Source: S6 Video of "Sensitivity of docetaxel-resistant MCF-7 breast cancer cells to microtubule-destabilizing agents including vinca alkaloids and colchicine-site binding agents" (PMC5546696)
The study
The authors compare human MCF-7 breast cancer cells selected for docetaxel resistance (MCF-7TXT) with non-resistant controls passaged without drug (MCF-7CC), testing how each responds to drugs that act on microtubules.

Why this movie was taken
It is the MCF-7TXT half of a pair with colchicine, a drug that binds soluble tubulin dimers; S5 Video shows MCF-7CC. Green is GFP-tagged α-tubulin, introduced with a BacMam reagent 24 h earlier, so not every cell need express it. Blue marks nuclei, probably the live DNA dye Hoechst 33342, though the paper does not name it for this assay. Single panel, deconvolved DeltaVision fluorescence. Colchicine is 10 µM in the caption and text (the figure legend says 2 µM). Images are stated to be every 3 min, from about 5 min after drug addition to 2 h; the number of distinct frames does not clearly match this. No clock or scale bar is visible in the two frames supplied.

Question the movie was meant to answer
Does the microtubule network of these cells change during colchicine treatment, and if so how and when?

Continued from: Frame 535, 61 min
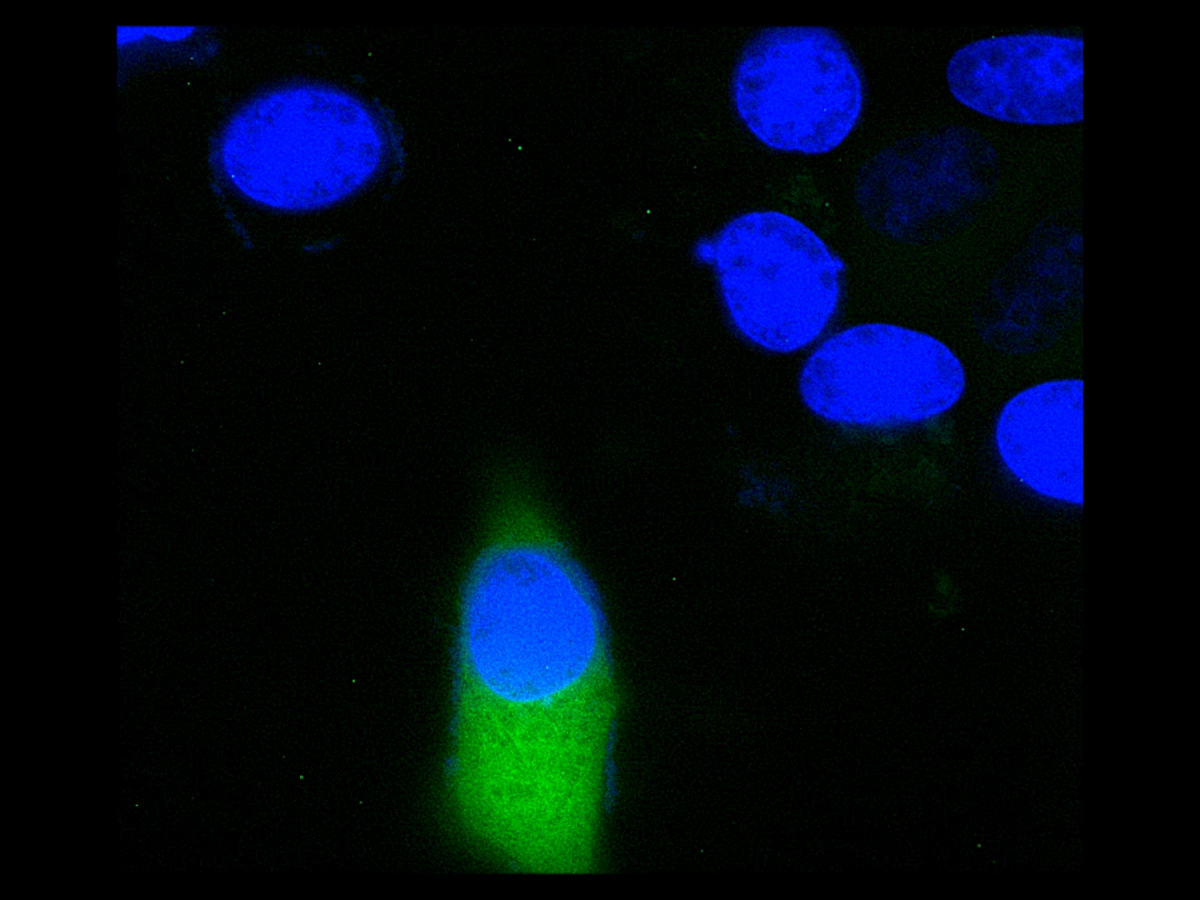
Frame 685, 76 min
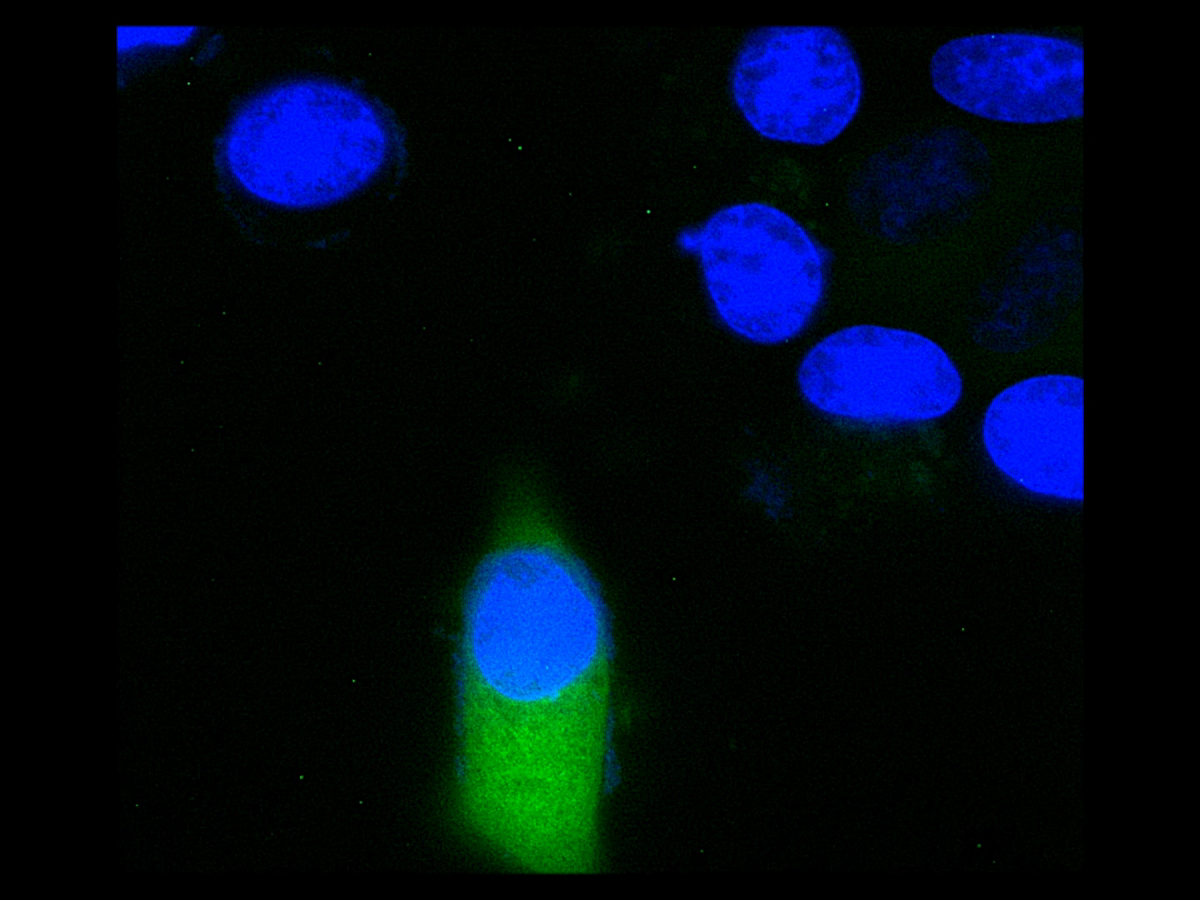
The expressing cell appears to be in a slow phase. Much of its tubulin is diffuse, and colchicine causes little further visible loss of polymer. GFP-α-tubulin below the nucleus shows a faint mesh in grainy haze, crossed by the oblique strand seen at 61 min, which keeps its place and angle through 76 min. A microtubule that lasts this long under colchicine is probably a stable one, although efflux holding the drug below a clearing dose could also spare it.

The cell is reshaping instead. Its flanks draw in slightly and the side corner smooths, the faint trail of the side process disappears, and the soft tip persists. Tubulin signal over the nucleus rises relative to the cell body, probably because the cytoplasm around the nucleus thickens as the cell narrows, though a change of focus could contribute. The cell does not round up, and its nucleus hardly moves.

Several neighbouring nuclei drift gradually toward the expressing cell's side of the field, by different amounts. Because the expressing nucleus stays put, this is cell or nuclear movement rather than stage drift. One neighbour's DNA body travels with its nucleus at a constant distance, so it is attached to it or pressed against it. No nucleus condenses, so all remain in interphase.

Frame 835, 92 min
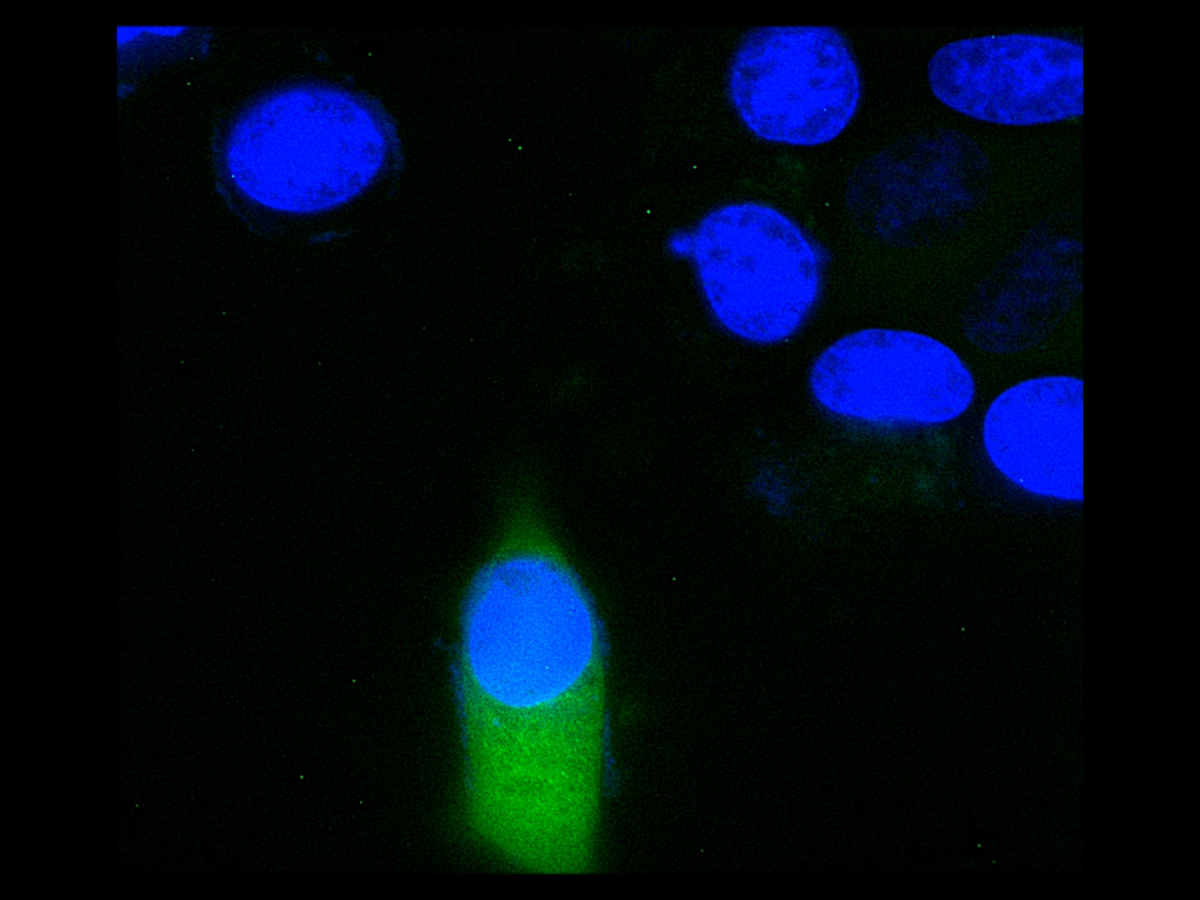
The expressing cell keeps a small remnant of its microtubule array, and the slow phase continues. The oblique GFP-α-tubulin strand below the nucleus grows fainter but remains recognisable in granular haze. This is consistent with colchicine-bound dimers failing to replace polymer as the last microtubules turn over. The change is small, and noise could still hide other stable filaments.

The cell narrows slightly at both flanks while its nucleus begins to slide toward the cell body, and the soft tubulin-containing tip draws back by a similar amount. Tubulin signal over the nucleus keeps rising relative to the body, as expected if the narrowing cell thickens there. Weaker microtubule-based positioning or actomyosin pulling could move the nucleus; this is probably not stage drift, because the neighbours move differently.

The oval neighbouring nucleus moves steadily away from the expressing cell, while the nucleus with the attached DNA body edges the opposite way. That body stays at the same distance from the nucleus, on the same narrow neck, so the association is stable rather than growing. Cell or nuclear movement therefore persists under colchicine, and chromatin remains interphase.

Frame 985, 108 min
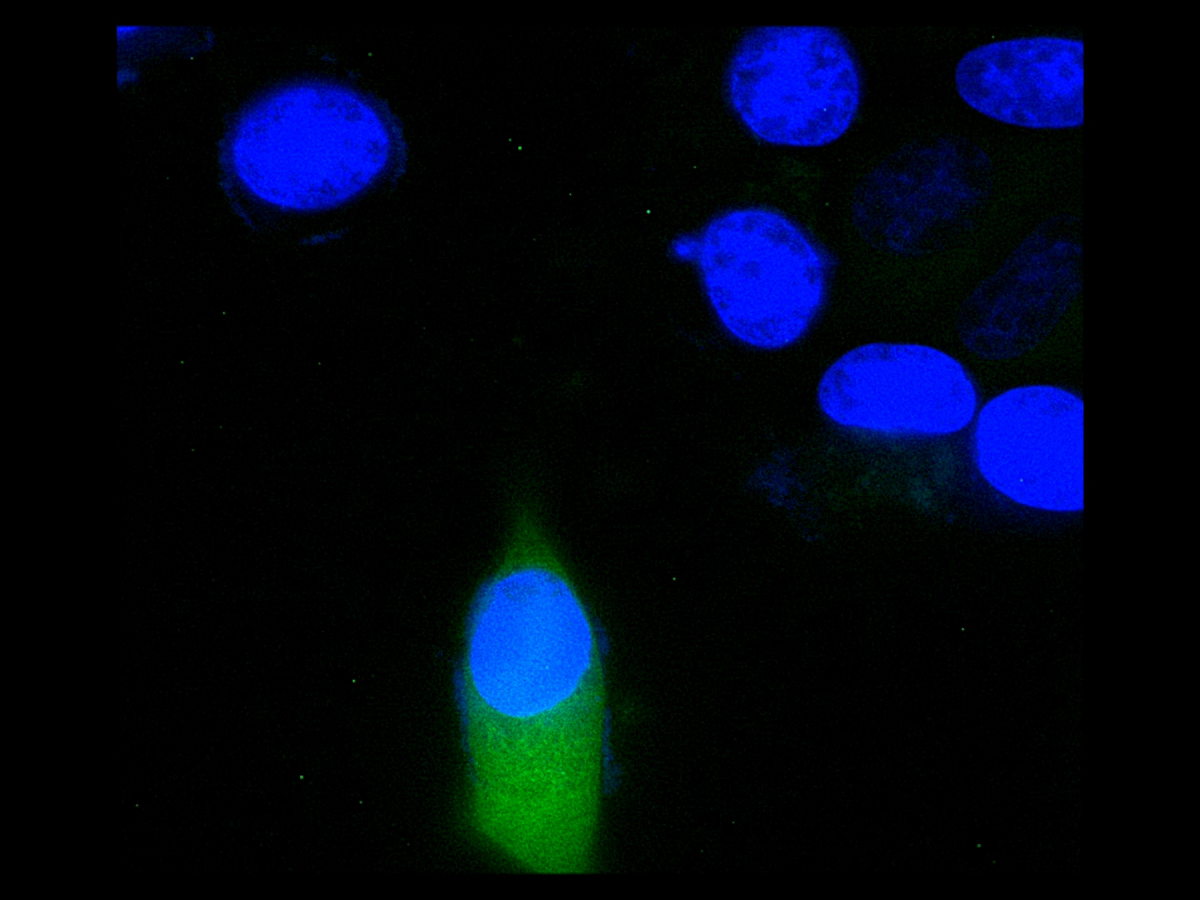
The expressing cell stays in its late, largely diffuse state. The oblique GFP-α-tubulin strand that outlasted the rest of the array can still be recognised at about 104 min but not clearly at 108 min, leaving grainy haze with short lines near one flank. Those may be the last filaments or folds near the cell edge. Most of the polymer that can be resolved here has therefore gone, though a fine stable remnant may survive.

Shape change is now the clearer event. The nucleus continues its slide toward the cell body and narrows, losing about 7% of its outlined area while unlabelled neighbours keep theirs. The cell narrows around it, the tubulin-containing tip moves back together with the nucleus as a slimmer cone, and tubulin signal over the nucleus rises further. This probably reflects actomyosin squeezing and pulling on a cell with weakened microtubule support, although nuclear rotation or a change of focus could also shrink the outline.

The oval neighbour's nucleus and the larger one beside it converge until they almost touch, while the nucleus at the far edge keeps sliding out of view. Such different paths argue for cell or nuclear movement. The DNA body beside its neighbour's nucleus stays attached at the same distance. Chromatin remains uncondensed, so no cell has entered mitosis.

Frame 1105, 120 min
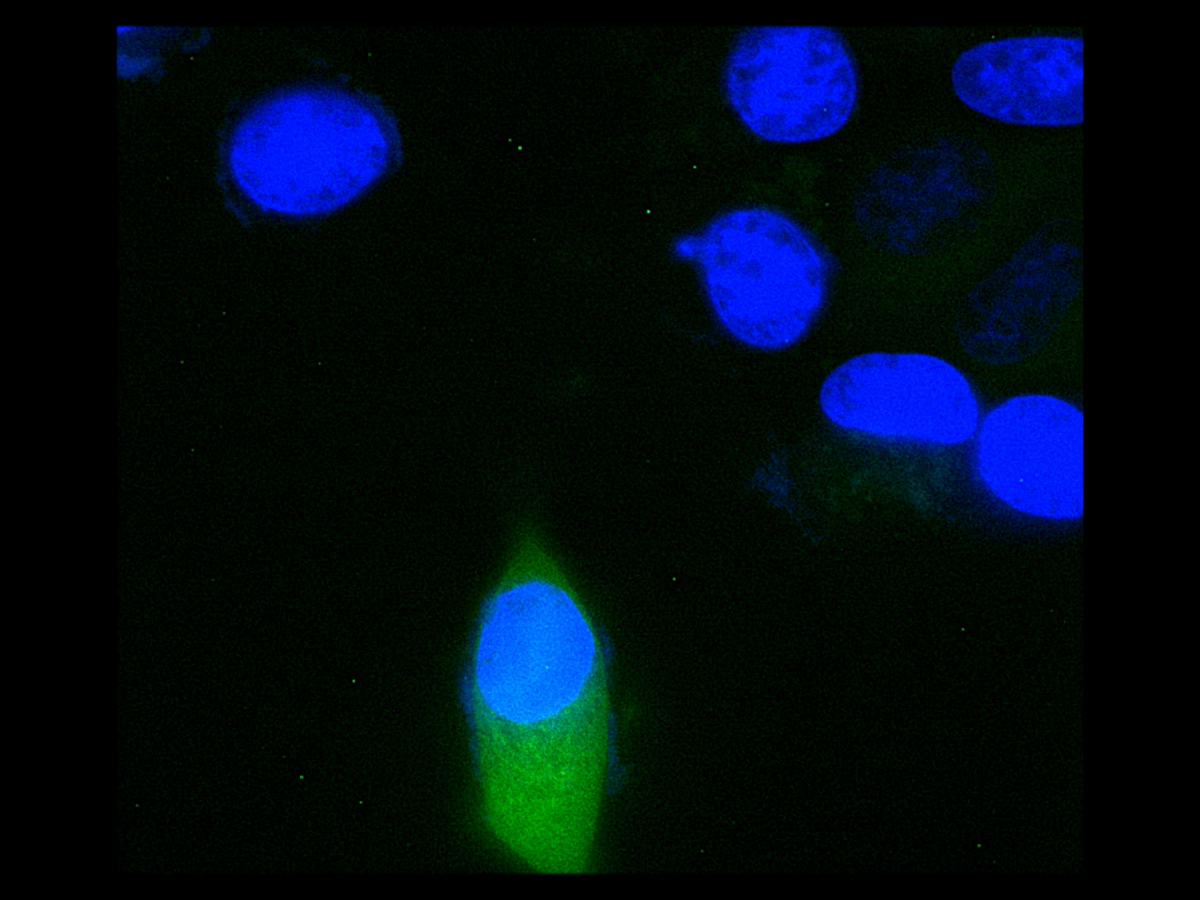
The expressing cell ends the two hours with its array apparently mostly depolymerised. GFP-α-tubulin below the nucleus is a grainy haze with only short, uncertain lines near one flank, and no long filament can be followed. Colchicine therefore produced a gradual net loss here, in which a few strands outlasted the first hour, and a fine stable remnant could still survive unseen.

The cell's shape keeps adjusting. Its nucleus shifts a little further toward the cell body and narrows again, to roughly five-sixths of its outlined area at 61 min, while neighbouring nuclei stay the same size. The tubulin-containing cone draws back slightly faster than the nucleus, and the lower side corner smooths into a taper. Tubulin over the nucleus is now almost as strong as in the cell body. These changes fit a cell that narrows and thickens around its nucleus, probably through actomyosin contraction with little microtubule support.

The oval nucleus and its larger neighbour now move together and stay nearly touching, while the nucleus with the attached DNA body barely moves. Chromatin stays uncondensed, with no mitotic entry or nuclear fragmentation. One cell, without an untreated control, cannot show how docetaxel resistance alters this response.

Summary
Interphase microtubules persist by exchanging tubulin dimers with a soluble pool. Colchicine ties up dimers and blocks regrowth, so the array shrinks as old polymer turns over. At 5 min, the single clearly expressing MCF-7TXT cell has long GFP-α-tubulin filaments curving beside its nucleus and entering its extensions. By 18 min, a side lobe has gone, the thin side process has faded to a stub, and much of the cell body shows shorter, curved strands in haze. A fine mesh persists at 32 min and thins by 46 min, but a few oblique strands remain at 60 min. One is still recognisable at about 104 min, and no long filament can be followed at 108 or 120 min. From 61 min the brighter view shows that the tapering extension had dimmed rather than withdrawn. Over the second hour the cell narrows, its nucleus slides toward the cell body and loses about 16% of its outlined area, and tubulin signal over the nucleus rises, probably because contractility meets less microtubule support and the cell thickens. No cell rounds up or condenses its chromatin. Neighbouring nuclei keep moving, so motility or intracellular nuclear movement continues.

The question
Partly answered. The network changes: long filaments at 5 min give way to shorter, sparser strands by 18 to 46 min, then to mostly diffuse tubulin with a few surviving strands, which become untraceable by about 108 min. This fits gradual, probably incomplete depolymerisation. MCF-7TXT cells express high ABCB1 (PMC3900991), so efflux may slow the drug, but resistance did not visibly prevent a response in this cell. The paired MCF-7CC movie also loses filaments gradually and keeps some long ones at its end, so the pair shows no obvious protection of the resistant cell. The 5, 18 and 46 min frames show the change best; 104 and 120 min show the late state. Confidence is limited by one labelled cell per movie, no pre-drug or untreated view, a focal step near 6 min, dimming through the first hour, and a display or acquisition change at 61 min that also occurs midway through the MCF-7CC movie. That change lowers strand contrast, so the amount of polymer before and after it cannot be compared directly.

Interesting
First, the thin side process fades from its outer end to a stub by 18 min while filaments remain in the cell body, yet a faint trail is visible there at 61 to 67 min. Processes may depend on the most dynamic microtubules and lose tubulin before they retract, or GEF-H1–RhoA contractility may thin them. Confidence is moderate for the tubulin loss, low for mechanism. Test: add a ROCK inhibitor and image membrane and tubulin in full z-stacks.

Second, the expressing cell's nucleus moves toward the cell body by 18 min, back toward the tip by 60 to 76 min, then bodyward again by 120 min, when it also narrows while its neighbours do not. Shifting actomyosin forces could move and squeeze a nucleus that microtubules no longer anchor. Confidence is moderate for the late narrowing, lower for the early movement, since focus contributes. Test: track nuclei in z-stacks with fixed beads, with and without blebbistatin or LINC disruption.

Third, a neighbour's DNA body is separate and internally textured at 5 min, touches its nucleus by about 32 to 46 min, and then stays at a constant distance. It is probably a micronucleus pressed against the nucleus, perhaps reflecting past missegregation, although a bleb with an unseen bridge remains possible. Confidence in the association is high, in its identity low. Test: lamin and centromere staining, comparing MCF-7CC.

